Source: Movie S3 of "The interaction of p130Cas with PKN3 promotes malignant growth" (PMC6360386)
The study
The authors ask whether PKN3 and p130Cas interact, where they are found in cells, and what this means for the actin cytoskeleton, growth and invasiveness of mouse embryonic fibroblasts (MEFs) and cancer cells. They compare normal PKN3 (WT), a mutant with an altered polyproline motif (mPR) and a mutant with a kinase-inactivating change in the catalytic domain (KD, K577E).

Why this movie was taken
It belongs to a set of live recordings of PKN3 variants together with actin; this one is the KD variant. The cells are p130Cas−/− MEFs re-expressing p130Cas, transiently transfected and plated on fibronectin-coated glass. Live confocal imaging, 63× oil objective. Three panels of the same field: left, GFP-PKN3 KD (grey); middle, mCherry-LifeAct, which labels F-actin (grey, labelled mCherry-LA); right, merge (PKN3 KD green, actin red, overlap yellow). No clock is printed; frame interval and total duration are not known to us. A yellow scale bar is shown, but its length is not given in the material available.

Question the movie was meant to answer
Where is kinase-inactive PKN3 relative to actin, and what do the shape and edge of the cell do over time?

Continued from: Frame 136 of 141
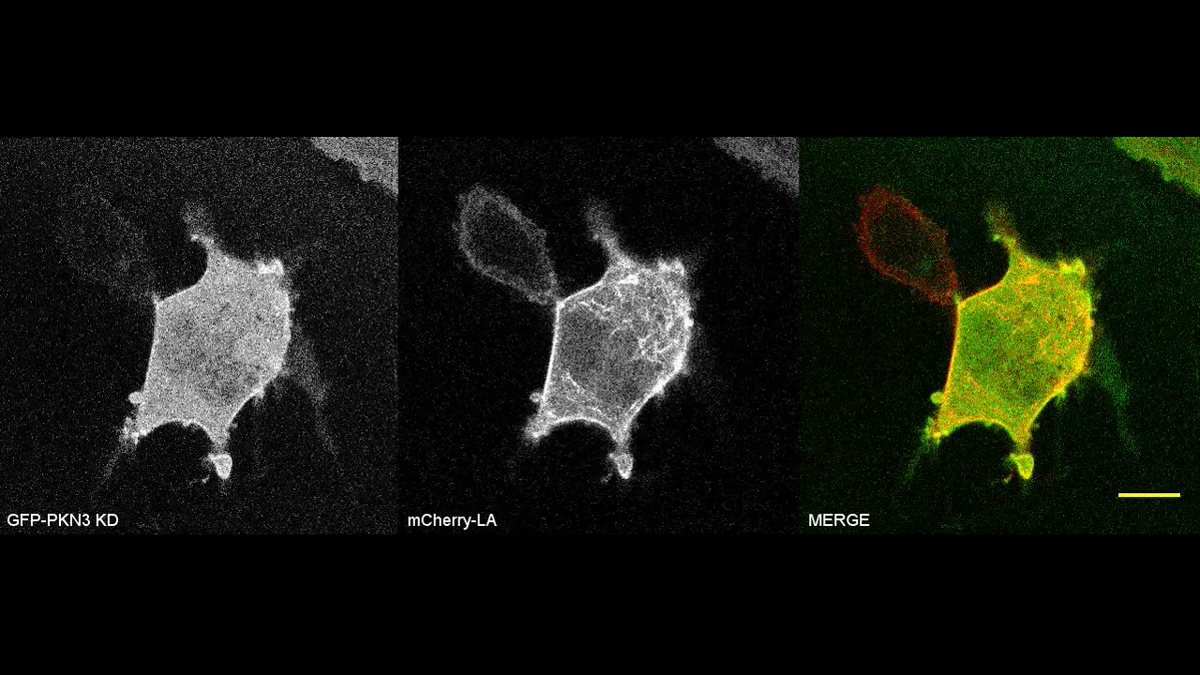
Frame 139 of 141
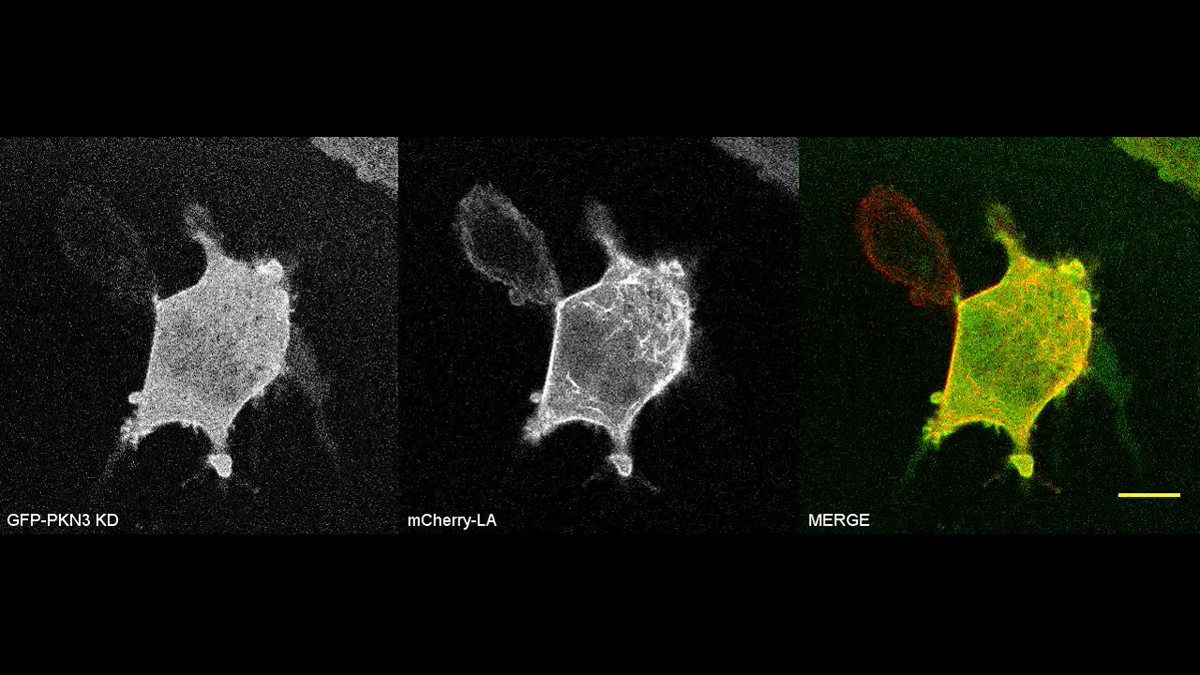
The cell's body holds its tension, and the clearest new activity is in the neighbour. Beside the contact, the neighbour's tapered end widens again as a small, rounded, LifeAct-rimmed lobe bulges from its lower side, probably a bleb or local protrusion like the loops seen here before. It carries almost no PKN3 KD, which supports the view that those earlier LifeAct-rich loops belonged to the neighbour. It also says little about PKN3's preferences, because that cell barely expresses the construct.

In the imaged cell, the central extension keeps its rounded tip bearing both markers, while fine threads now extend to either side, the latest of its filopodium-like protrusions. They carry faint PKN3 KD as well, about a fifth of the cytoplasmic level against over a third for LifeAct. At the ruffling end, the beaded remnant of the lobe changes little. The straight border bundles and the faint PKN3 KD-marked apron persist. Kinase-inactive PKN3 thus still accompanies cortex and gathered edge membrane, enters the thin protrusions weakly and barely marks internal fibres, but one cell cannot show what catalysis normally contributes.

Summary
The fibroblast balances actomyosin tension against fibronectin adhesions, while actin assembly at its edge forms ruffles and filopodium-like threads. Times are frame numbers because the interval is unknown; the 141 frames hold only 40 different images, so an event spanning three or four frames is a single step. At frame 1 the cell is broadly spread, with ruffles on one end and flank, a few straight stress fibres, and LifeAct-rich concave borders between probably anchored extensions. The flank and adjoining corner pull in until about frame 43, and the body loses about 18% of its area by 46. It then pauses (46–64), shrinks slowly again (64–100) and ends about 27% smaller without clear net migration. The ruffled lobes give way to beads and narrow processes, while threads extend, swing and vanish throughout. A patch rich in both markers sits at the contact from the start, condenses to a crescent (82) and is lost (104–136). Inside, straight stress fibres give way to curved F-actin arrays (82–139). PKN3 KD stays cytoplasmic throughout, with extra signal at ruffles, tips and cortex.

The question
The movie answers this partly. Kinase-inactive PKN3 overlaps F-actin in ruffles and lobes (frame 1), the contact crescent (82) and the extension tip (139), and from about frame 21 is slightly raised along the tensed border. It barely follows internal fibres, where LifeAct contrast is 65–95% of the cytoplasmic level but PKN3 KD contrast is below 10%. The threads carry it faintly, mostly at 10–35% of its cytoplasmic level, with LifeAct usually at 30–65%. Catalysis is therefore not required for its presence in these places, although folded membrane could raise both signals and active recruitment is unproven. The edge loses its sheet-like ruffles and keeps making filopodium-like protrusions around a tensed, shrinking body. In the companion recordings, one WT cell keeps broad lamellipodia and nearly constant area, while one mPR cell loses about a tenth of its area and keeps LifeAct-rich lobes. Retraction is thus not unique to KD, and one cell each, with unknown intervals, cannot show that lost kinase activity causes it. One possible link is that PKN3 phosphorylates ARHGAP18 and thereby helps lower active RhoA (PMC7594087), so its loss could leave contraction stronger; this movie has no RhoA readout. Phototoxicity or ordinary behaviour could also explain the retraction.

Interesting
1. The retracting flank leaves an apron and corner extension marked by PKN3 KD but poor in LifeAct (29–139). Its PKN3 KD holds at about a third of the cytoplasmic level while LifeAct falls to a tenth. PKN3 may bind membrane independently of F-actin, or residual cytoplasm may remain. The persistence is convincing, the cause uncertain: the extension was LifeAct-rich at frame 1 and both markers blur as it dims, so focus may contribute. Test with a membrane marker, free GFP and z-stacks or TIRF.

2. Straight stress fibres give way to curved, ring-like actin beside a LifeAct-poor, probably nuclear zone (82–139). That zone first looks like two ovals, possibly two nuclei, and roughly doubles in area while the body shrinks. The cell has probably thickened, or the plane has moved upward, so the curved actin may be dorsal rather than rebuilt stress fibres. I am moderately sure of the change, not of its cause. Test with z-stacks, a nuclear stain, myosin and paxillin markers.

3. The contact patch holds both markers from frame 1 to about 100, then disappears (104–136), leaving a narrow touch. It may be this cell's edge overlapping the neighbour and being released, or PKN3 KD kept at a cell–cell contact. Its loss is convincing, its ownership likely but unproven, and focus could contribute. Test with differently labelled neighbours, a cadherin marker and z-stacks.

